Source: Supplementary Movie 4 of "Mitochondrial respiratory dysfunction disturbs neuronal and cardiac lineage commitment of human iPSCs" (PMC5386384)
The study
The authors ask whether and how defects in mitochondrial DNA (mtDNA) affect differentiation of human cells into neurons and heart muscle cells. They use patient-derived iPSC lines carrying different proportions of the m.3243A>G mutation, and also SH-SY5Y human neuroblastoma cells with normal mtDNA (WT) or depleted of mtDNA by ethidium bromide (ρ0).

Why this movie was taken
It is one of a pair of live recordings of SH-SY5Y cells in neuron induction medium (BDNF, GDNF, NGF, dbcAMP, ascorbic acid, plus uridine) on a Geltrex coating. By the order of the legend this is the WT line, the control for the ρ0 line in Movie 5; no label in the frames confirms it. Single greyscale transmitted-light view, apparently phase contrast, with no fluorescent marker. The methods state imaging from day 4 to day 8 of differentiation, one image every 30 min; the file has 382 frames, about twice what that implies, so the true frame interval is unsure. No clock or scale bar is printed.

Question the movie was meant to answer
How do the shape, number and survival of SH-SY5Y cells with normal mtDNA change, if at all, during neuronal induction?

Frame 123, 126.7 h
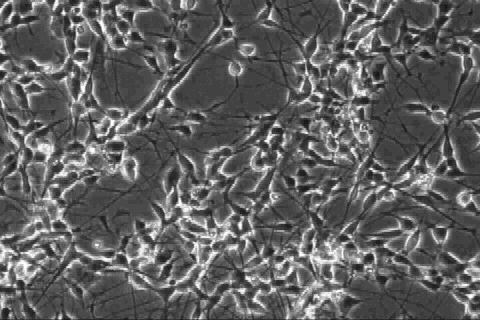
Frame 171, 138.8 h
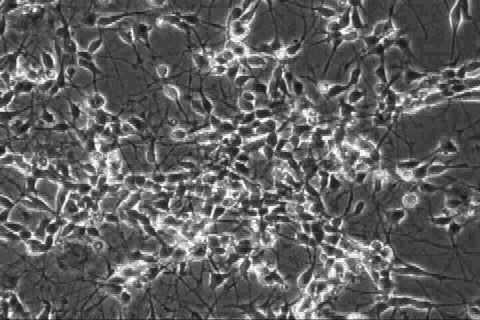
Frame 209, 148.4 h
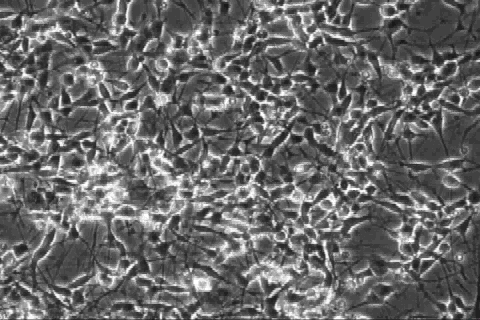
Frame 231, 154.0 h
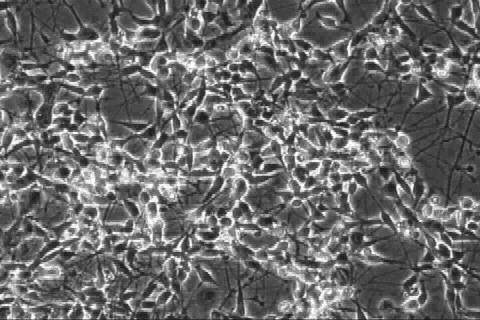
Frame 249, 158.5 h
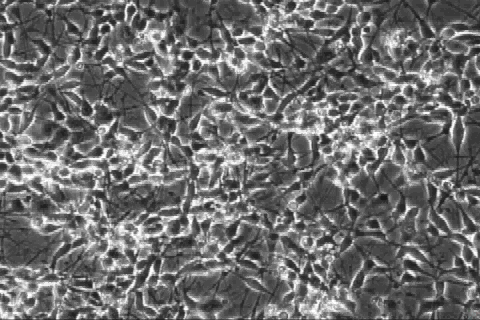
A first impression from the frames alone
Possible large, flat cells sit inside some 'bare' clearings while neuroblast-like cells curve around them. Seen: several clearings contain a broad, dark, grainy, roughly round patch rather than smooth matrix, notably lower left at 131.5 and 138.8 h and upper left at 161.5–167.3 h. Neighbouring bodies wrap around the upper-left patch in arcs by 166.6–170.6 h. Known: SH-SY5Y cultures can contain flat, substrate-adherent S-type cells beside neuroblast-like N-type cells, and the two states can interconvert. Inference: these patches may be S-type or otherwise flattened cells, so some bare matrix may be occupied and some clearings may be set by sorting between two cell states. Matrix residue or out-of-focus material could look alike at this resolution.

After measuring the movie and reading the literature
A few large flat cells among neuron-like cells
A few grainy patches in this neuron-forming cancer-cell culture look like large, flat, living cells rather than bare surface, a long-known feature of this cell line, and no measurement shows that other cells specially arrange themselves around them.

Two tests matter most. Markers that would show S-type identity do not exist for this recording, so identity is untested. The claim that neighbours wrap around the patches could be tested, and it failed: none of six patches stood clearly above ordinary clearings, and three were lower. Arcs are what the rim of any hole looks like.

What is seen is narrower. At upper left (frames 259-293, about 160.5-169 h) a dark oval core sits in a thin grey sheet with an edge, roughly 100 by 55 um by hand. It held its place over 18 time points; at most 2% of control bodies were as steady under three tracker settings. This is the one patch of five tracked whose persistence is robust. At lower left a faint ring-shaped nucleus with grains lies in a low-contrast sheet, but its steadiness depends on the tracker setting. The lower-centre patch, the patch in frame 193 and one in movie 5 were no steadier than other dark bodies. Tracker hopping may explain this, but it leaves those three resting on appearance.

Appearance is helped by the paper itself. About half of the file's frames are interlaced mixtures or repeats, leaving about 191 time points at 30 min. Frame 193 then matches the published Day 6 WT panel by eye, which shows that patch more sharply, with a nucleus-like ring and grains. Similar patches appear by eye in the mtDNA-depleted movie and its Day 4 panel. Compression or dirt is therefore an unlikely general explanation.

The best reading is that a few large, flat cells are present. S-type identity is plausible, at about 0.6, because parental SH-SY5Y is known to include larger, flatter, strongly adherent S-type cells, about 20% in one laboratory, and they are also shown in phase contrast elsewhere. Flattened or senescent N-type cells remain possible. I cannot give their frequency, because an automatic census missed the known examples, nor say what fraction of clearings is truly bare.

At frames 293-297 the upper-left cell seems to lose its flat form within about an hour, with a compact bright cell at the core site. One event cannot separate shape switching from division, death or another cell passing over.

The paper pictures such cells without labelling them, in Fig. 4c; the text passages found, Fig. 4d and Fig. 5 do not address them, and its supplementary file was not available. The practical point is small: the control culture may not be uniformly neuronal. As biology it is ordinary for this line.

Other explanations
(1) Flattened or senescent N-type cell, giant cell, or cell flattening before death: about 0.35 as the identity of the flat cells; phase contrast cannot separate these. (2) Matrix residue or debris: about 0.05 for upper left, up to 0.2 for the weaker patches, whose cores were no steadier than other bodies. Against it: nucleus-like core and changing edge. (3) Out-of-focus material: about 0.05; neighbouring cells are in focus and the still shows a sharp ring. (4) Video artefact: about 0.02; patches stay in uncombed frames and one is in the published still. (5) Active wrapping or sorting by neighbours: about 0.04; alignment equals that around plain clearings.

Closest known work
Nearest: PMC3776921 (opened). Parental SH-SY5Y is mostly N-type with about 20% S-type cells in that laboratory, larger, flatter and strongly adherent; interconversion is cited. Same: cell line and appearance. Differs: retinoic acid, markers, no time-lapse in the passages read. Left as new: only that such cells are probably seen in this BDNF/GDNF/NGF/dbcAMP recording. Others: PMC12289780 (opened), enriched large flat S-type cells with more vimentin, in phase contrast; PMC12604937 (opened), an RA/BDNF/dbcAMP protocol meant to favour N-type over S-type cells; PMC11534981 (opened), epithelial to neuron-like change with RA/BDNF. PMC6449373 and PMC11648246 (abstracts only), two cell states in neuroblastoma. PMC3280994 (abstract only), segregation of co-cultured cell types.

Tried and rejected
Against the reading: persistence failed for 3 of 5 patches and was setting-dependent for a fourth; my first lower-left track was also within the null. Wrapping: 0 of 6 patches clearly exceed clearings, and 3 of 6 were below. The tracker can hop to neighbouring dark bodies, so failure does not prove a patch is not a cell. Automatic census of clearings with a broad dark core (4 of 80 in movie 4, 5 of 111 in movie 5) missed the known cells and is discarded, so there is no frequency estimate. The smooth clearings used as controls were selected for low texture and cannot tell what fraction of clearings is bare. Five-frame medians blurred the cells. A search for N/S-type spatial sorting in neuroblastoma found nothing relevant. Patches were chosen by eye and sizes are hand-measured.

